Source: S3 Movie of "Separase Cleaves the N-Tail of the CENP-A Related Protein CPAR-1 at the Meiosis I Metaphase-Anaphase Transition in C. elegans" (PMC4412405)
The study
The authors examine CPAR-1, one of two proteins in the worm C. elegans related to the centromeric histone H3 variant CENP-A, and follow how it behaves on chromosomes during oocyte meiosis and early embryonic divisions.

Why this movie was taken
It films meiosis I in an oocyte of strain OD145, which expresses CPAR-1 with GFP fused to its C-terminus, next to the histone fold, from a pie-1 promoter transgene. Other movies in the set show CPAR-1 with GFP on its N-terminal tail, so this one allows the tag positions to be compared. Single greyscale panel; brightness reports CPAR-1::GFP, which labels meiotic chromosomes. No second chromosome marker is shown. Each frame is a maximum projection of 5 planes, 2 µm apart (8 µm thick). Frames are 20 s apart, 32 frames, about 10 min; no clock is printed. The field is 13.1 x 13.1 µm (about 0.13 µm per pixel). Anterior is left.

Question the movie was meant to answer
How do the arrangement and brightness of the CPAR-1::GFP signal behave over time during meiosis I?

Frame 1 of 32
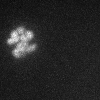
The C. elegans oocyte enters meiosis I with six bivalents, each a pair of homologous chromosomes held together by a crossover and by cohesin. It builds its spindle without centrosomes, normally near the future anterior cortex. In other work, the bivalents align, separase is activated, cohesin between the homologs is cut, and one set moves to the cortex for the first polar body while the other stays in the egg. These chromosomes are holocentric, and CENP-A itself is dispensable for their meiotic segregation, so what a CENP-A relative does here is an open question. With GFP beside the histone fold, the signal reports the part of CPAR-1 expected to sit in chromatin. Comparison with the N-terminal tag tests whether tail and fold share the same fate through division.

The homologs have not yet separated into two sets: CPAR-1::GFP marks one compact cluster about 4 µm across, made of rounded and elongated lobes that are probably condensed, partly overlapping bivalents. The protein covers the chromosome bodies broadly, with little signal in the cytoplasm. The lobes lie at varied angles with no clear plate, which suggests prometaphase or a metaphase array seen obliquely; the cleft through the cluster is probably space between bivalents, since chromatin still bridges it.

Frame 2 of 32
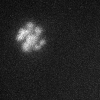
The oocyte is carrying its bivalents as one unit, and the homologs have not separated. In 20 s the whole CPAR-1::GFP cluster moved about 1.3 µm, mostly toward the posterior, while staying about 4 µm across. It kept the same overall orientation, and most of its pattern of lobes is unchanged, so the array shifted almost rigidly rather than being rebuilt. The cause is probably bulk motion: the spindle being carried by kinesin-driven transport or cytoplasmic streaming, or the oocyte itself shifting. With no cortex or spindle marker, these cannot be told apart.

Only small internal changes are visible. The anterior bar and the elongated central mass stay roughly parallel, the cleft between them looks more filled, and a gap opens beside a posterior lobe. Slight jostling of bivalents by microtubules or a small tilt of the array in depth would both do this. The clefts still lie between lobes, which fits the reading of spaces between bivalents. CPAR-1::GFP still covers the chromosome bodies, with no clear change in brightness.

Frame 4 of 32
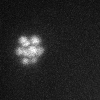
The six bivalents are still one set, and the whole array is turning as it travels. The CPAR-1::GFP cluster moved about 1.5 µm over 40 s, mostly across the anterior-posterior axis and faster in the second 20 s, yet it stays nearly 4 µm across. In the first 20 s the lobes rearranged into two oblique rows, which no simple in-plane turn explains, so the array probably tilted in depth or bivalents shifted. In the second 20 s the pattern turned by roughly 30-35°, largely as a unit, into three tiers: a broad central band flanked by pairs of rounded lobes. The two rows were therefore not lost; they probably became the anterior and posterior halves of the tiers. They have not moved apart, so anaphase has not begun.

Such a turn fits rotation of the spindle: in other work the spindle rotates until it is perpendicular to the cortex at the metaphase-anaphase transition (PMC4481507). The oocyte itself could also be rolling, and no cortex or pole is labelled. The paired lobes in each tier may be the two homologs of bivalents lined up along the spindle axis, though adjacent bivalents could look similar. CPAR-1 remains broadly on the chromosomes, with no clear loss and no build-up in the cytoplasm.

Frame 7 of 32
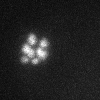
The six bivalents may be starting to split into two sets of homologs, but the frames don't yet settle this. In the first 20 s the three tiers turned together by about 25-30°, in the same sense as the turn before it, so the whole array has swung by about 60° in 40 s. That supports rotation of the spindle or oocyte as a unit. The turning then nearly stopped while the broad central band parted, first thinning and then opening into a cleft. The chromosomes now form two roughly parallel rows of three lobes, one anterior and one posterior, with the row centres moving from about 1.4 to 1.6 µm apart, mostly in the last 20 s.

A cleft opening across all three tiers at once is what early anaphase would give if separase had begun releasing homologs, and in other work the bivalents are already stretched by poleward pulling just before they separate (PMC10775986). However, the array is barely wider, so six intact bivalents tilting into a clearer view would look similar. Rows that keep moving apart would favour anaphase.

CPAR-1::GFP stays on both rows with no measurable loss, though some signal still lies in the narrow cleft.

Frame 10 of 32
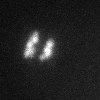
The oocyte has most likely entered anaphase I: the six bivalents are resolving into two sets of homologs. The two CPAR-1::GFP rows have kept moving apart, from about 1.6 to 2.2 µm between centres in 60 s at a nearly even pace, and a continuous cleft now runs between them. That favours separase having released the homologs over the earlier alternative of intact bivalents tilting into view.

The separate lobes have also merged into two nearly parallel bars, each about 3-3.5 µm long, mainly in the second 20 s. Each set has probably drawn into a plate, with some turn toward an edge-on view. In other work the spindle shortens as homologs are first pulled toward its poles, and microtubules between the sets push them apart later (PMC10775986). Neither poles nor microtubules are labelled here, so this movie cannot say which force is acting.

Both sets keep bright CPAR-1::GFP, with total signal down by less than a tenth, so the fold-side GFP stays on chromatin through early anaphase. This says nothing about whether the N-terminal tail is still attached.

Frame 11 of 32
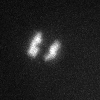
The homologs are still being pulled or pushed apart, which strengthens the anaphase I reading: the two chromosome sets have gone from about 2.2 to 2.5 µm between centres in 20 s. At roughly 0.7 µm per minute, this matches or slightly exceeds the earlier pace. Both sets also drifted posteriorly, the posterior one further (about 0.7 versus 0.5 µm). Bulk movement of the spindle or oocyte therefore probably adds to the separation, and which set is moving relative to the spindle cannot be told.

The sets stay nearly parallel and almost keep their lengths. One end of the posterior set curves back toward its partner, perhaps because a chromosome there trails slightly or lies at a different angle, but the gap widens there too and no CPAR-1::GFP bridge spans it. This is consistent with the homologs having been fully released.

CPAR-1::GFP remains on both sets without clear loss; the posterior set's brightest spot looks more even, within frame-to-frame variation.

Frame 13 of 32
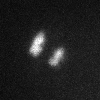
Anaphase I is continuing at a steady pace: the homolog sets have gone from about 2.5 to 2.8 to 3.0 µm between centres over 40 s, roughly 0.9 µm per minute. The posterior set made most of the movement (about 1 µm, versus 0.3 µm for the anterior set), much of it across the anterior-posterior axis, so the line joining the sets turned by about 15°. The spindle therefore probably turns while the homologs separate. Whether they are moving toward shortening poles or being pushed by a lengthening midzone cannot be told without a microtubule or pole marker. The anterior set may be held near the cortex, but no cortical marker shows this.

The curved end of the posterior set has become blunter and the set slightly more compact, as if the chromosome there caught up or changed angle. No CPAR-1::GFP spans the gap.

CPAR-1::GFP stays on both sets. The posterior one looks dimmer only in the latest frame, without a visible cytoplasmic rise. Chromosomes lying between the widely spaced focal planes could cause that, so loss of CPAR-1 from this set is not established.

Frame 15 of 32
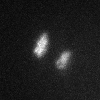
Anaphase I is still moving the homolog sets apart, slightly more slowly: they have gone from about 3.0 to 3.2 to 3.4 µm between centres over 40 s, roughly 0.6 µm per minute. The line joining them has kept its angle, so the earlier turning has paused while separation continues. Both sets shifted posteriorly, the posterior one nearly twice as far (about 0.9 versus 0.5 µm), which again suggests separation added to bulk drift. The gap has no CPAR-1::GFP bridge.

The posterior set's dimming has now lasted through three frames, so it is more than flicker. Its peak brightness fell about twice as much as the anterior set's, and it has become slightly broader, which fits some of its chromosomes tilting or moving between focal planes. However, the total signal of both sets fell by about the same small fraction, a little under a tenth, so bleaching or a gradual loss of CPAR-1 from both sets may also contribute. The cytoplasm shows no rise, though a small release spread through the oocyte could go unseen.

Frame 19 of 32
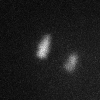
The oocyte is in later anaphase I, and the homolog sets are still separating but more slowly. They have gone from about 3.4 to 4.1 µm between centres over 80 s, mostly in the first 20 s and then by about 0.1 µm per step. The present phase of separation is probably slowing, although movement in depth would also shorten the measured distance. In the last 20 s both sets shifted posteriorly together, so bulk drift continues. The posterior set briefly showed a small lobe toward its partner, probably a chromosome at a different angle. No CPAR-1::GFP bridges the gap, so nothing suggests a trailing homolog.

Both sets have dimmed by about a fifth, and the anterior set's internal texture has smoothed. A decline shared by the two sets points to bleaching, defocus or gradual CPAR-1 loss acting on both, and the cytoplasm shows no rise. Even so, both sets remain clearly labelled well after homolog separation, so much of the fold-side GFP stays on chromatin.

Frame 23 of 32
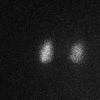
The homologs show no net further separation in this interval, and the late anaphase spindle, or the oocyte around it, is turning instead. The sets stay about 4 µm between centres for 80 s, so separation has paused or any further movement is hidden in depth. Meanwhile the line joining them swings by roughly 25-30° to lie nearly along the anterior-posterior axis, turning fastest in the third 20 s step. The sets move in opposite directions across that axis and their own angles partly follow, so this is rotation more than bulk drift. The sets probably remain mechanically linked, perhaps by midzone microtubules. Streaming or cortical contraction before polar body formation could drive the turn, but neither is visible.

The anterior set dims slightly further, while the posterior set dips and then recovers as it becomes rounder, leaving their summed signal almost unchanged. That reversal suggests tilt or depth contributes to the posterior set's faintness, although bleaching or modest CPAR-1 loss remains possible. Fold-side GFP clearly persists on both sets.

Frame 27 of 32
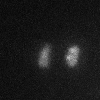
The homologs show no net separation in this interval, and the late anaphase I spindle now seems to wobble and probably tilt in depth. The sets stay about 3.7-4.0 µm apart, varying between steps and ending closer together. The swing of the line joining them has paused, leaving only a few degrees of wobble, and the pair drifts together by roughly 0.5 µm across the anterior-posterior axis. The sets still move as a pair, which fits a persisting mechanical link. No constriction or polar body is visible, so which set will be discarded remains unknown.

The CPAR-1::GFP brightness has reversed: the anterior set has faded by more than a quarter while the posterior set has brightened by a similar amount and regained texture, becoming the stronger one. Their summed signal is almost unchanged. Bleaching cannot produce that recovery, and reloading of CPAR-1 onto only one set so fast is unlikely. Tilt carrying one set toward focus and the other away explains it better, so the posterior set's earlier dimming was probably partly optical. Fold-side GFP remains on both sets, though an overall loss cannot be excluded.

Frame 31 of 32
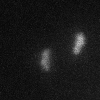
The anaphase I homolog sets are probably separating again while the spindle tilts back toward the image plane. Their centres first drew in from about 3.7 to 3.2 µm, then spread to 3.6, 4.0 and finally 4.9 µm, beyond the earlier maximum of about 4.1 µm. The posterior set was broadest at the closest spacing, and both sets are narrower at the widest, as expected if these plates swing from a slanted to a more edge-on view. Earlier tilt may therefore have hidden some distance, but late elongation may also have resumed; in other work a lengthening midzone pushes the homologs apart in the last phase of anaphase (PMC10775986).

The joining line also swung about 25° off the anterior-posterior axis, pausing in the last step. It turned in the same sense as the earlier swing toward that axis, so the rotation resumed rather than reversed. The posterior set moved almost 2 µm while the anterior set moved about 0.4 µm, which could mean anterior anchoring, but no cortex or polar body is visible.

CPAR-1::GFP remains on both sets, still brighter posteriorly. Their summed signal has slipped by about 15%, with no cytoplasmic rise, so slow bleaching, depth or gradual loss may be continuing.

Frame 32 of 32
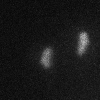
The homolog sets are still moving apart in late anaphase I, now about 5.2 µm between centres, up from 4.9 µm. The posterior set made most of this step (about 0.5 µm posteriorly), while the anterior set shifted about 0.3 µm, largely across the axis. This favours resumed spindle elongation, though a spindle levelling out in depth could still contribute. The anterior set broadened as the posterior one turned slightly upright, so the two plates are not simply swinging edge-on together. The gap has no CPAR-1::GFP bridge. The faint cytoplasmic haze falls off around the anterior set on its anterior side, a weak hint that this set lies near the oocyte's edge.

CPAR-1::GFP still covers both sets, the posterior one brighter, with no cytoplasmic rise. Across the movie, the label passes from one cluster of bivalents to both homolog sets. Total signal was steady as the homologs first parted, then declined gradually to about half. The exchange of brightness between the sets looks largely optical, but the shared decline could be bleaching, depth or gradual loss. Much of the fold-side GFP therefore stays on chromatin through anaphase I. The fate of the N-terminal tail needs the other tag, and the movie ends without a visible polar body.

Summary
The C. elegans oocyte in meiosis I separates paired homologs on a spindle built without centrosomes; in other work, separase cuts the cohesin joining them. In the first 20 s, CPAR-1::GFP marked one cluster about 4 µm across, probably the bivalents, which shifted almost rigidly. Between 40 s and 1 min 20 s the whole array turned by about 60°, which fits the spindle rotation known to precede anaphase (PMC4481507), although the oocyte could also have rolled. By 2 min a cleft divided the lobes into two rows, which in hindsight was probably anaphase onset. By 3 min the rows had become two parallel bars, 2.2 µm apart.

The homolog sets separated at about 0.7 µm per minute, reaching 3.4 µm at 4 min 40 s and 4.1 µm at 6 min. From 6 to 7 min 20 s the spacing held near 4 µm while the pair rotated, probably still linked by midzone microtubules. The measured spacing then dipped to about 3.2 µm at 9 min, probably through tilt in depth, and rose to 5.2 µm at 10 min 20 s as the pair turned further. No CPAR-1::GFP bridge spanned the late gap, and no polar body was visible.

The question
The CPAR-1::GFP signal starts as one cluster (frame 1), resolves into two rows (frame 7), then passes to both homolog sets (frames 10-13) and stays there to the end (frames 23 and 32). This movie answers the arrangement clearly and brightness only partly. Total signal stays level while the rows first part (frames 4-9), so no abrupt loss accompanies homolog separation. It then falls by roughly a third by frame 19, nearly holds to frame 28, and ends at about half. The posterior set recovers while the anterior fades at nearly constant total (frames 23-27), so tilt and depth explain much of the difference between them. The shared decline could be bleaching, depth or gradual loss of CPAR-1; cytoplasmic signal does not rise.

The companion movies help. With GFP on the N-terminal tail, chromosome signal falls by about 90% within 60 s as the rows begin to part, while the histone marker on the same chromosomes stays bright. Nothing like that happens here. The histone marker later dims by roughly a quarter, as does the point-mutant CPAR-1 with GFP on its N-terminal tail, so some late dimming is not specific to this protein; exposures are not matched. The contrast fits reported cleavage of CPAR-1 by separase (PMC9577544), with the tail lost and the fold-side GFP staying on chromatin. This movie alone shows only the fold-side part.

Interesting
1. The sets separated, plateaued near 4 µm, then spread to 5.2 µm. In other work the spindle first shortens as homologs move poleward, and a midzone then elongates to push them apart (PMC10775986), so the two phases here might correspond. Confidence is low to moderate, because tilt can hide distance. Three-dimensional tracking with labelled tubulin and spindle poles would test it, followed by depletion of midzone proteins.

2. The pair swung by 25-30° at nearly constant spacing (frames 19-23), then by about another 25° in the same sense (frames 27-31), suggesting the sets stay mechanically coupled while the spindle is turned. I am fairly confident of the rotation, but not of its cause. Imaging cortex and yolk movement, or cutting the midzone with a laser, could separate cortical force from streaming.

3. Separate lobes merged into smooth bars soon after the cleft opened (frames 7-10). The histone-labelled sets in a companion movie do the same, so this is chromosome behaviour rather than CPAR-1 redistribution. The chromosomes of each set may be drawn together, perhaps by microtubules or chromosome surface proteins. Confidence is moderate, since an edge-on view would look similar. Finer z-sampling with a histone H2B marker would test this, and would also provide a ratio to correct CPAR-1 brightness.

